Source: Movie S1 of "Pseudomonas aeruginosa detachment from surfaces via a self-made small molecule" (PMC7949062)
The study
The authors let single Pseudomonas aeruginosa (strain PA14) cells attach to a surface, treat them with small molecules or culture fluids, and ask how the treatments affect attachment and type IV pili, the thin surface fibres that the cells can extend and retract.

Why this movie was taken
It is the control, with cells given phosphate buffered saline (PBS) for about 5 min; a companion movie shows cells given a test compound, MHQ. The cells carry a cysteine point mutation in the pilin PilA (pilA-T51C), so pili can be labelled with the green dye AF488-maleimide; labelling was done before treatment. Cells lie between a coverslip and a 1% agarose PBS pad. Single panel, 100x oil objective, fluorescence shown in grey. Each frame was rescaled to saturate 0.3% of pixels to account for photobleaching, so brightness cannot be compared between frames. The printed clock runs from 0 to 35 s, with about 8 distinct frames. Scale bar 5 µm.

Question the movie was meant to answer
Do labelled pili show any activity on PBS-treated cells, and on which cells?

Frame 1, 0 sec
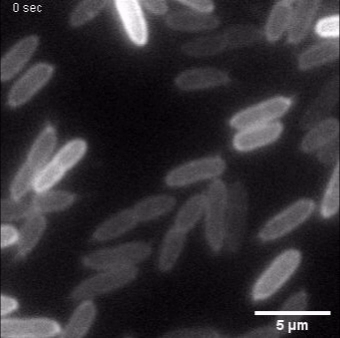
These rod-shaped *P. aeruginosa* cells carry a labelled pool of the pilin PilA, which they can use to build type IV pili. In this species, pilus machines sit mostly at the poles: PilB drives pilin subunits from the inner membrane into a growing fibre, and PilT, with PilU, drives its disassembly, returning the subunits to the membrane for reuse. AF488-maleimide reacts with the cysteine in PilA-T51C on exposed fibres, so retraction brings dye into the cell envelope, and later pili can be built partly from labelled subunits. That recycling probably explains why many cells glow along their edges, as in the touching pair, although some dye may have bound other thiols.

The cells differ widely in label, perhaps reflecting how much pilus they exposed and retracted during staining. The few extremely bright ones may instead be damaged cells that let dye in. Several rods are constricted at the middle, consistent with division.

Several cells already carry labelled projections at their poles, probably short pili. The clearest is on the upper cell of the touching pair, whose outer pole runs out into a narrow point angled off the cell axis, roughly half a micrometre long. In the group around the bright constricted cell, the long dim cell's free pole and the lowest cell's outer pole carry faint fringes, and a very faint wisp extends nearly 1 µm from the dim cell just below the bright one. The side walls show nothing similar, as expected for polar machines. One frame cannot tell extending fibres from retracting or idle ones.

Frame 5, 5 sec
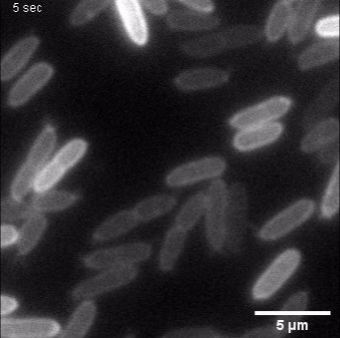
Pili at several poles have changed within 5 s, each in its own way. The clearest extension is on the cell to the lower right of the touching pair: from its lower pole a faint fibre about 1 µm long now reaches obliquely toward the overlapping central cells, where only a short smear lay before. PilB could build this within one interval, since labelled pili in *P. aeruginosa* strain PAO1 extend at about 0.25 µm/s and retract at about 0.18 µm/s (PMC11868832).

The upper cell of the touching pair has lost most of its narrow point, but a shorter, splayed signal remains at that pole, as expected if PilT is partway through withdrawing a fibre or the fibre has swung round. The dim cell below the bright constricted one now has a brighter, shorter tuft in place of its faint wisp. The lowest cell of that group shows a fainter, more spread-out polar fringe, and the isolated cell above and left of the touching pair gains a small spike at one corner of its pole.

The side walls of the same cells stay steady, so a focus shift explains these changes poorly. The rods keep their orientations, and no pilus visibly drags a cell, although the pad would resist such pulling.

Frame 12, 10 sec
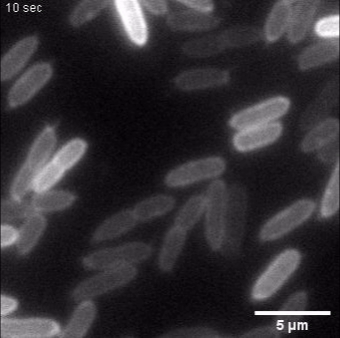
Several pili have withdrawn over these 5 s. The upper cell of the touching pair has lost the last of its polar projection and ends in a smooth, round pole, so a fibre present at 0 s took between 5 and 10 s to disappear. The roughly 1 µm fibre on the lower pole of the cell to its lower right has also gone, as has most of the tuft on the dim cell below the bright constricted one. PilT-driven retraction fits, since at about 0.18 µm/s (PMC11868832) a 1 µm fibre needs five to six seconds. Fibres could also have swung out of focus, but general sharpness is unchanged and the side walls are steady.

The long dim cell against the bright constricted one has not lost its projection but changed its form. Its free pole, which carried a faint fringe at 0 and 5 s, now looks forked, with one short fibre pointing out on the side facing the bright cell and reaching about 0.8 µm. PilB could have built a new fibre there, or an existing one may have swung round. The lower of the two parallel cells beyond that group gains small spikes at both poles, so two machines may be working in one cell. No cell is visibly dragged across the surface.

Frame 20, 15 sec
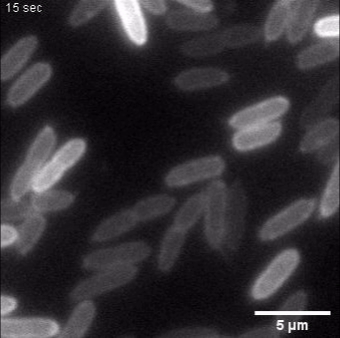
The long dim cell has lost the fibre at its free pole, leaving a smooth end, so a projection seen from 0 to 10 s has now been withdrawn or has swung out of view. PilT-driven retraction fits: at about 0.18 µm/s (PMC11868832), a fibre of 0.8 µm would take four to five seconds, about one interval. The bright neighbour's constriction and the side walls look the same as before, which argues against focus. The parallel pair beyond that group has also lost its small polar spikes.

Other poles gain signal at the same time. The cell to the lower right of the touching pair now puts out a short projection from its upper pole, toward the bright cell beside it; 10 s earlier it was the lower pole that carried a fibre, so machines at both ends of one cell appear to be working at different times. A faint wisp reaches about half a micrometre beyond the lower poles of the overlapping central cells. The dim cell just below the bright constricted one has a small wisp at its exposed pole, close to the blur limit. The touching pair stays smooth-ended.

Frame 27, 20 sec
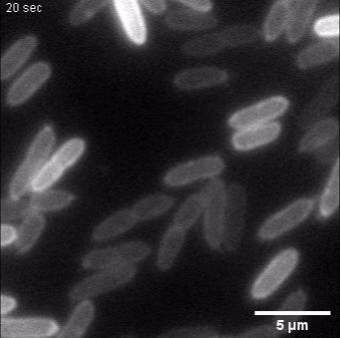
The clearest growth is at the upper pole of the cell to the lower right of the touching pair: the short projection seen at 15 s has enlarged and now spans about 0.65 µm, leaning against the bright cell next to it. Growth across two frames fits continued PilB-driven extension of one fibre, and the fibre may be touching its neighbour, although glare from that cell hides the tip.

Other poles behave differently. The faint wisp beyond the lower poles of the overlapping central cells has gone, as retraction would explain. The dim cell below the bright constricted one keeps a small point that neither lengthens nor withdraws; it could be a stalled or surface-held pilus, or a tapered pole. The isolated cell above and left of the touching pair glows more at and just beyond its active pole. The long dim cell's free pole is still without a resolved fibre.

The bright cell's constriction and the side walls show no matching change, so these gains and losses do not share one focus shift. They look instead like separate polar machines at different stages of their cycles.

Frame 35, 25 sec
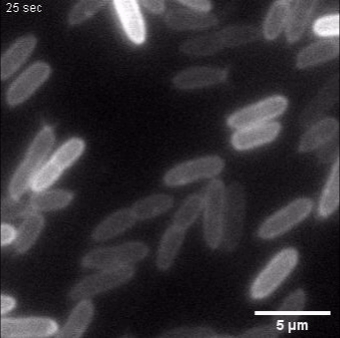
Pilus machines at different poles move in opposite directions over the same 5 s. The largest change is a loss: the projection at the upper pole of the cell to the lower right of the touching pair, which had lengthened from 15 to 20 s, has disappeared, as PilT-driven withdrawal would explain. The cell body did not visibly jump toward its neighbour, so the fibre either was not firmly attached, was too weak to move a cell held under the pad, or swung out of focus.

The long dim cell beside the bright constricted one again carries a faint, splayed fringe reaching about 0.7 µm beyond its free pole, with signal on two sides of the tip. This fits PilB building one or more short fibres from labelled PilA at a pole that had been bare at 15 and 20 s. Just below, the dim cell has lost the small point at its exposed pole. The isolated cell above and left of the touching pair has lost signal straight ahead of its pole and shows a small spike at the corner instead, so its fibre may have swung or been replaced.

The bright cell's constriction and the side walls stay steady, so a shared focus shift does not explain this mixture. The touching pair still shows no fibres.

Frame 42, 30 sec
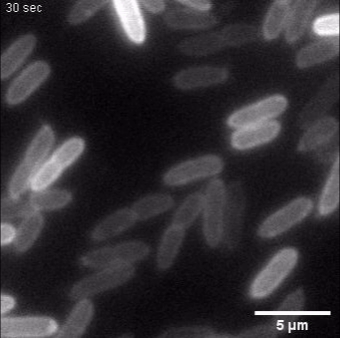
This is the quietest interval so far, with one clear event. The long dim cell beside the bright constricted one has lost most of its splayed fringe, leaving a pointed pole. That pole has now gone through two rounds of projection and loss, from 0 to 15 s and from 20 to 30 s, which fits repeated PilB extension and PilT withdrawal of short fibres, although single fibres swinging out of focus could contribute.

Elsewhere the poles change little. The dim cell just below the bright constricted one stays rounded, and the isolated cell above and left of the touching pair loses its distinct corner spike while its pole stays brightly edged. A bright point at the outer pole of the dim lower-left pair is no brighter than in earlier frames, so it says little about new pilin gathering there.

The touching pair stays smooth-ended. Fewer pili may be out at this moment by chance, or fading dye may be making short fibres harder to see. No cell moves clearly relative to its neighbours over these 5 s.

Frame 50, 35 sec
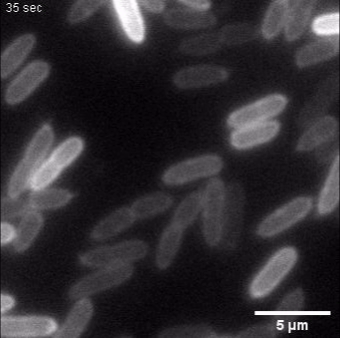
Pili reappear at several poles that have used them before. The clearest is on the dim cell just below the bright constricted one: its exposed pole, rounded at 30 s, again carries a narrow tip reaching about a third of a micrometre outward. This pole has now lost and regained a projection more than once, as expected if PilB rebuilds a short fibre from labelled PilA after PilT withdraws one. The long dim cell regains a little signal at its free pole. The isolated cell above and left of the touching pair again shows a small point at its active pole, and the touching pair's upper cell has a slight point where it carried its fibre at 0 s, though this is close to the blur limit.

The side walls and the bright cell's constriction do not change to match, so focus is a poor explanation. The field drifts slowly as a whole. The isolated cell has moved a little more than the rest, about 0.1 to 0.2 µm over the movie and toward its active pole, which could be a slight pilus pull but is near the limit of what can be measured. Over 35 s, PBS-treated cells cycle short projections, most probably pili, at about half of the poles that can be judged, while the other poles stay quiet at this sampling rate.

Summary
*P. aeruginosa* builds type IV pili from PilA held in the inner membrane. From other work, PilB drives extension, and PilT with PilU drives retraction, which returns subunits for reuse. Here the labelled rods glow along their edges, consistent with dye-bearing PilA in the envelope, though other thiols may contribute.

Short projections, mostly 0.3 to 1 µm long and most probably pili, come and go at many poles. The touching pair's upper cell had one at 0 s, shorter at 5 s and gone by 10 s, with a doubtful small point at 35 s. The cell to its lower right had a fibre of about 1 µm at its lower pole at 5 s, gone by 10 s, then one at its upper pole that grew from 15 to 20 s and was gone by 25 s. The long dim cell beside the bright constricted one carried a fringe from 0 to 10 s, lost it by 15 s, regained it at 25 s and had lost most of it by 30 s. The dim cell below had a wisp or tuft at 0 to 5 s, a small point at 15 to 20 s and a new tip at 35 s. The isolated cell above and left of the pair changed its polar spikes repeatedly. No cell clearly twitched.

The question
Yes. Labelled pili show short-range activity on many PBS-treated cells. Signal just beyond the poles varied about three times as much as signal just beyond the side walls. Of 24 poles that could be judged, 12, on 10 of 15 cells, varied more than any side wall did; some of these lie close to neighbours and are less certain. The clearest are the five cells named above and the lowest cell of the group around the bright constricted one. Focus does not explain this: general sharpness fell by only about 10% over the movie, and poles changed in opposite directions while side walls stayed steady. Quiet poles include both ends of the large bright cell at lower right and of the cell just above the overlapping central cells. Frames 5 s apart miss most of each extension and retraction, so quiet cells may have been missed.

In the companion MHQ movie, none of 20 poles varied more than the most variable side wall over 55 s, and poles were as steady as walls. This fits MHQ stopping visible pilus activity, but it is one field per treatment.

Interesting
First, the lower-right cell used its lower pole at 5 s and its upper pole at 15 to 20 s. In other work some *P. aeruginosa* cells make pili at both poles (PMC12533971). Whether the two ends take turns or fire independently is open. Confidence in the two events is fairly high; imaging every second for several minutes would test for alternation.

Second, projections return at the same poles but not always in the same direction: the long dim cell's fringe was forked at 10 s and on two sides of the tip at 25 s. Several machines may share a pole, or one fibre may swing. Confidence is low to moderate; faster imaging with tagged PilB or PilT, and a *pilT* mutant, would separate them.

Third, cells differ strongly in label, yet label did not predict activity: the touching pair's bright upper cell and the dim cells were both active, while some bright poles were quiet. Label may record past pilus exposure rather than present cycling. Confidence is moderate; a no-cysteine control and a membrane-damage dye would show how much of the body signal is recycled pilin.

Fourth, the isolated cell crept 0.1 to 0.2 µm toward its active pole relative to the field. A weak pilus pull against the pad is possible, but the shift is near the measurement limit.

